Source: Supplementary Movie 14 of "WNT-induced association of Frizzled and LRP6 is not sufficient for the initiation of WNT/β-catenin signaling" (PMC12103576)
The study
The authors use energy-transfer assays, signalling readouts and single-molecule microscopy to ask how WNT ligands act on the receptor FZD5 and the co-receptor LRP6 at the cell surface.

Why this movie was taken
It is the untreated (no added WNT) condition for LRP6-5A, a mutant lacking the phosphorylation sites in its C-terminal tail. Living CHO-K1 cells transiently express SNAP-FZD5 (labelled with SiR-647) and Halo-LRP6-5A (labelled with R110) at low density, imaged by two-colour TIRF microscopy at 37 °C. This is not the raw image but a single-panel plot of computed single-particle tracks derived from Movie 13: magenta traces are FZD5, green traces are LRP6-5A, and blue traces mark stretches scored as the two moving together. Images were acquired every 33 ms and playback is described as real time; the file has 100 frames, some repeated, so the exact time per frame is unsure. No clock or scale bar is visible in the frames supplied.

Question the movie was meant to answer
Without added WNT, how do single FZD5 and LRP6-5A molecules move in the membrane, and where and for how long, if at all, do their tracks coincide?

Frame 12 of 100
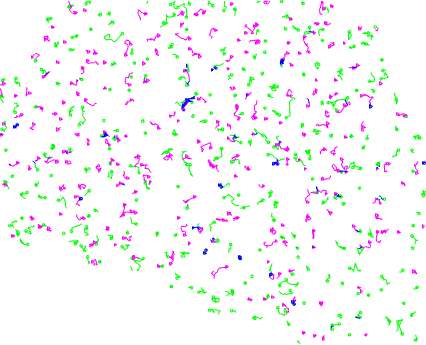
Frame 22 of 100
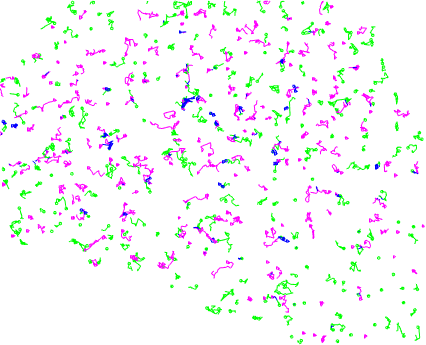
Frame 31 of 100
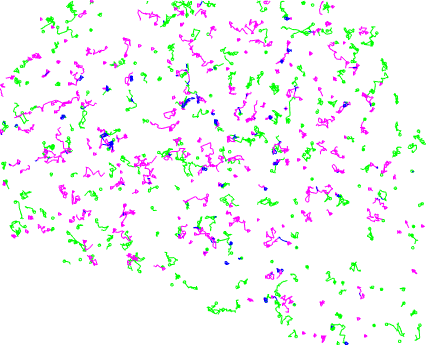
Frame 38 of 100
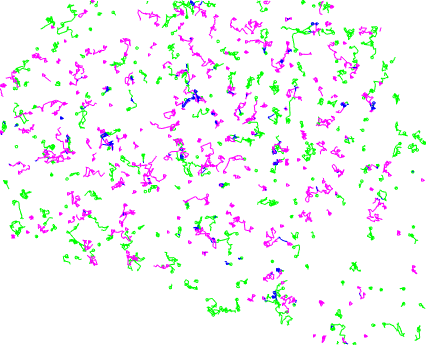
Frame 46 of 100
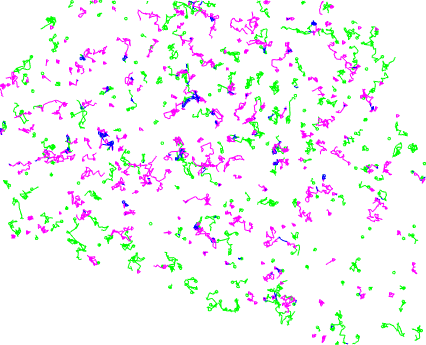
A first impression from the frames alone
FZD5–LRP6-5A contacts recur at one membrane hotspot without added WNT. Seen: co-moving stretches from several pairs pile up in this small patch through most of the record, and new ones still form late. My earlier count gave about nine separate contacts within ~0.9 µm, where about one is expected if contacts were spread evenly. The raw recording of this cell (Movie 13) has its brightest persistent FZD5 patch here. Inference: a fixed membrane feature, such as a clathrin pit, cortical corral or FZD5-rich nanodomain, may gather both receptors without LRP6 tail phosphorylation. Local FZD5 crowding alone could also raise chance meetings.

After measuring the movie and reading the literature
Receptor contact hotspot also seen in control cell
In one cell, a small membrane patch where two Wnt receptors seem to meet again and again is really there, but patches almost as busy appear in one cell with an unrelated receptor, so a local crowd of Frizzled molecules is a sufficient, though unproven, explanation.

First, what could not be tested: contacts in this patch against matched-density randomised tracks (no trajectories supplied), and any clathrin, caveolin or actin marker. The plot also could not be aligned to the raw movie.

Without added WNT, FZD5 and the phosphorylation-dead LRP6-5A should meet mostly by chance. The first reader saw one patch where co-moving stretches pile up. In this one cell it is there: two foci carry the densest blue, with new blue from frame 3 to 100. A disc about 0.9 µm across has 48 contact frames in 11 episodes, first in the movie; in a 5 px disc it barely leads, 36 against 35. Traces linger: 61 of 63 blue pixels at frame 41 remain at frame 100, against 40% overall. With touching episodes merged only three events remain, so many separate pairs are not shown.

The reader's refutation test was that the beta2-adrenergic receptor shows the same hotspots. With discs scaled to equal receptor density, one control cell has sites of 41 and 37 contact frames, and one FZD5/wild-type LRP6 cell has 41 and 39, against 48 here. So 2 of 2 other track movies have nearly as strong sites. This patch stays the strongest of three, but with one cell per condition that difference carries no weight.

The raw recording shows a two-lobed FZD5-rich patch of about 1 µm, lasting the record, with FZD5 spots 7.4 times the cell mean. LRP6-5A spots there are 0.35, 0.37, then 2.7 times the mean by thirds; the rise goes with one settled particle. Against my reading, LRP6-5A intensity is 1.8 times the mean, and coincidence is two- to three-fold above local density at two of three points, below it at the third. Four other sites in the cell score higher. FZD5 crowding is therefore shown in the raw patch; that it is the plotted hotspot, and that crowding causes the contacts, is inferred.

The paper scores contacts within 150 nm and finds basal FZD5-LRP6 contacts no longer than beta2AR-LRP6 ones. Fig. 5 marks basal binding rates NA and about 30% of basal contacts co-confined; Supplementary Fig. 10 shows an immobile fraction at rest. None maps contacts. The nearest paper I opened is EGFR gathering in clathrin pits without ligand.

Verdict: a real patch in one cell, ordinary by comparison with the control; its nature is unknown.

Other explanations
(a) Fixed membrane feature gathering both receptors (clathrin plaque, adhesion, corral), about 17%. For: FZD5 patch fixed for the record; LRP6-5A intensity 1.82x and one particle parked late. Against: LRP6-5A spots not enriched for two thirds of the record at the centre. No marker imaged: cause untested.
(b) Ligand-independent FZD5-LRP6-5A binding, about 5%. For: two- to three-fold coincidence over local product at two of three points. Against: sites nearly as busy with beta2AR; basal kon/koff NA; paper finds basal FZD5-LRP6 contacts no longer than beta2AR-LRP6.
(c) Tracking or plotting artefact alone, about 13%. For: flickering episodes, possible identity swaps in an unresolved cluster, persistent ink. Against: a persistent patch is visible in raw images, if it is the same site.

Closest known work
PMC12103576 (source; opened): same data, basal contacts treated as random-like, basal co-confined fraction plotted; no map of where. PMC4648588 (opened, passages): nearest known; EGFR aggregates in clathrin-coated pits in the immobile state without needing ligand. Same: receptor crowding at fixed sites without ligand. Differs: one receptor, clathrin co-imaged. Left as new: only that one CHO cell has a roughly 1 µm FZD5-rich patch without added WNT. PMC12095580 (abstract only): AP2 governs Wnt signalosome assembly. PMC4643199 (abstract only): chance colocalisation hard to separate from real transient contact.

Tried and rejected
Registration of Movie 14 to Movie 13 by heads, new ink, averages, flips, stretch, offsets: no convincing fit, and the same methods gave none for Movies 11/12, so it has no working positive control and says nothing either way. Density-weighted null on merged events: hotspot not exceptional, but the rule merges repeats and ink is a crude density proxy. Raw green against plotted contact times: best r 0.50 and 0.29, within the null range. First comparison with controls used one pixel radius for all movies; since plots are scaled differently I repeated it with scaled discs, which lowers the control values from 45 to 41. Literature searches for a ligand-free Wnt receptor hotspot: none found.

